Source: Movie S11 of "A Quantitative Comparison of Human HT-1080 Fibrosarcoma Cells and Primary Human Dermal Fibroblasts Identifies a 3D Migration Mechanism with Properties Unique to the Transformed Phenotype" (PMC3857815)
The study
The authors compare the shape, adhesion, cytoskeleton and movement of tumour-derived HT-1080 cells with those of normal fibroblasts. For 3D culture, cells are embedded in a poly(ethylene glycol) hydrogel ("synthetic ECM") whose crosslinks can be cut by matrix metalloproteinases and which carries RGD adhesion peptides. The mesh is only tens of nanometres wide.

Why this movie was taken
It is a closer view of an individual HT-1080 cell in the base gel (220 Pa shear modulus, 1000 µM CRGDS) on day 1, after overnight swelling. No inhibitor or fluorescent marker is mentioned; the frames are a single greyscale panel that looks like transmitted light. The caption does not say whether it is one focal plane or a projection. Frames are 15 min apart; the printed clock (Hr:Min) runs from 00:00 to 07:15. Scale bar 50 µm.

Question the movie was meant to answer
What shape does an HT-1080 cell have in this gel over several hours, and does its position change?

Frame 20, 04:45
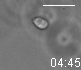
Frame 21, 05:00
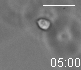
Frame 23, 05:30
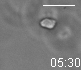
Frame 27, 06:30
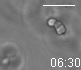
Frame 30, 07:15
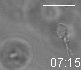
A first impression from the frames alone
The cell appears to thread through one spatially fixed neck: lobes first, then half the body, then the tail. Seen: the front is ragged at 06:00. Small rounded lobes emerge at one point at 06:15. At 06:30 a waist separates a rear ball from a large front lobe, and at 06:45-07:00 a narrow knobbed tail remains in nearly the same place. By eye, the base of the lobes, the waist and the tail stay within a few micrometres of each other while most of the body volume passes from one side to the other. Established: a mesh of tens of nanometres cannot pass a cell body without being cut or deformed. Inference: the neck may be a gel aperture that the cell opened locally and then squeezed through, rather than a purely internal cortical waist. The notes call such necks temporary and recurring but do not test whether this one is fixed to the matrix. A fixed neck would mean the cell opens a small hole first and then empties through it, instead of widening a tunnel ahead of its body.

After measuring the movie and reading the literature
Tumour cell empties forward past a fixed waist
In one measured event, a fibrosarcoma cell in a tight gel pushes small lobes forward and then moves most of its body past a waist whose midpoint stays put to within about 4 micrometres; the authors already describe such fixed waists in other cells and attribute them to the cell's own contraction, and this movie cannot show whether a hole in the gel shapes this one.

The decisive test, whether the gel itself narrows at the neck, cannot be run: there are no beads, gel label or cortex label, and frames are 15 min apart. What follows rests on 1 event in 1 cell.

The gel mesh is tens of nanometres wide, so this HT-1080 cell must make its own room. At 06:15 lobes of 22 and 60 µm² sit ahead of a 290 µm² body. At 06:30 there is a rear ball and two forward compartments, separated by two folds. By 06:45 one body with a small rear knob has formed. The midpoint of the concavities flanking the neck stays within about 4 µm over frames 25-29 after drift correction, while the body centre moves about 17 µm. Projected area ahead of a fixed line rises 10, 29, 62, 88 and then 86%. So the neck does not travel with the body. Some numbers soften this: I chose the concavity pair, the left notch alone moves up to about 6 µm, and total projected area varies from 332 to 426 µm², so these are not volumes.

The cause is untested. The waist was 10.8 µm at 06:30, where the outline had been 13.4-14.5 µm across in the three frames before, so a small gel hole is not needed to explain it; cortical contraction or recoil of the old chamber would do. Yet at frame 23 the smallest chord at that site was only 9.8 µm. The forward fold site widened from 7.9 to 13.0 µm in one step, against a persistent small hole, while the 7.4 µm cell-lobe interface in frame 26 is compatible with an opening narrower than the body. These differences are a few pixels.

Position was not measured elsewhere. By eye, contents pass a constriction in 1 of 5 other movies (S3); S6 and S12 show necks at lobes but do not test passage past a fixed point; S19 and S1 give no support.

The source paper is the nearest known work. It says constriction rings or folds 'remained fixed relative to the matrix', links them to cortical contraction, and suggests that bulging protrusions help proteolysis. Fig. 6A shows this same cell but ends at frame 10. PMC11338266 uses prefabricated channels instead.

Commitment, as inference: cortical constriction held against the matrix about 50%, gel aperture about 25%, geometry alone about 20%, artefact about 5%. The kind of event is already in the paper; the aperture idea remains a proposal for a bead or labelled-gel experiment.

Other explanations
1. Gel aperture opened by lobes, then passed by the body (about 25%, inference). For: the lobe base lies within about 4 µm of the later waist; the cell-lobe interface in frame 26 is 7.4 µm, less than the body; the right notch lies near the old outline in raw coordinates; the mesh needs proteolysis. Against: the waist site had held a wider outline, so recoil of the chamber wall must be added; the forward fold site widened from 7.9 to 13.0 µm in one step, so no small hole persisted there. Not excluded.

2. Geometry only (about 20%, inference): a new bulge beside an old round chamber leaves notches where the outlines meet, and the rear knob is the ordinary uropod. For: notches lie close to old outlines. Against: width at the waist fell below that of frames 24-26, and folds cross the cell.

3. Tracking, focus or drift artefact (about 5%): drift is at most 2 px against a 17 µm move, but area changes of up to 28% show that focus or out-of-plane motion can alter widths.

4. Division or fragmentation: rejected, one body reforms in frame 28.

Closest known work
Nearest, opened: PMC3857815 (source). Same cells and gel, rings fixed to the matrix, read as cortical contraction. New here is only the measurement of one unplotted event and the untested aperture reading. PMC11338266 (opened, passages): MDA-MB-231 cells pass prefabricated compliant PEG-NB channels, with bead-tracked walls; the opening is made by the experimenter, not the cell. Abstract openings only: PMC6015082, MT1-MMP widens constricting matrix pores; PMC6160491, trapped nuclei direct matrix cutting; PMC7480866, model of rear-squeezing. Two ids tried from memory were unavailable and are not relied on.

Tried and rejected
Dark-ring threshold segmentation gave broken masks; its areas and widths are not used. The wide minimum search for the speck jumped between objects; a restricted search and image matching replaced it, with an imposed shift recovered to within 0.25 px once frame 26's own shift is allowed for. Frame 30 is not used because focus changes and registration jumps 2.7 px there. Division or fragmentation was rejected from frame 28. A single pinch point was rejected: frame 27 has two folds.

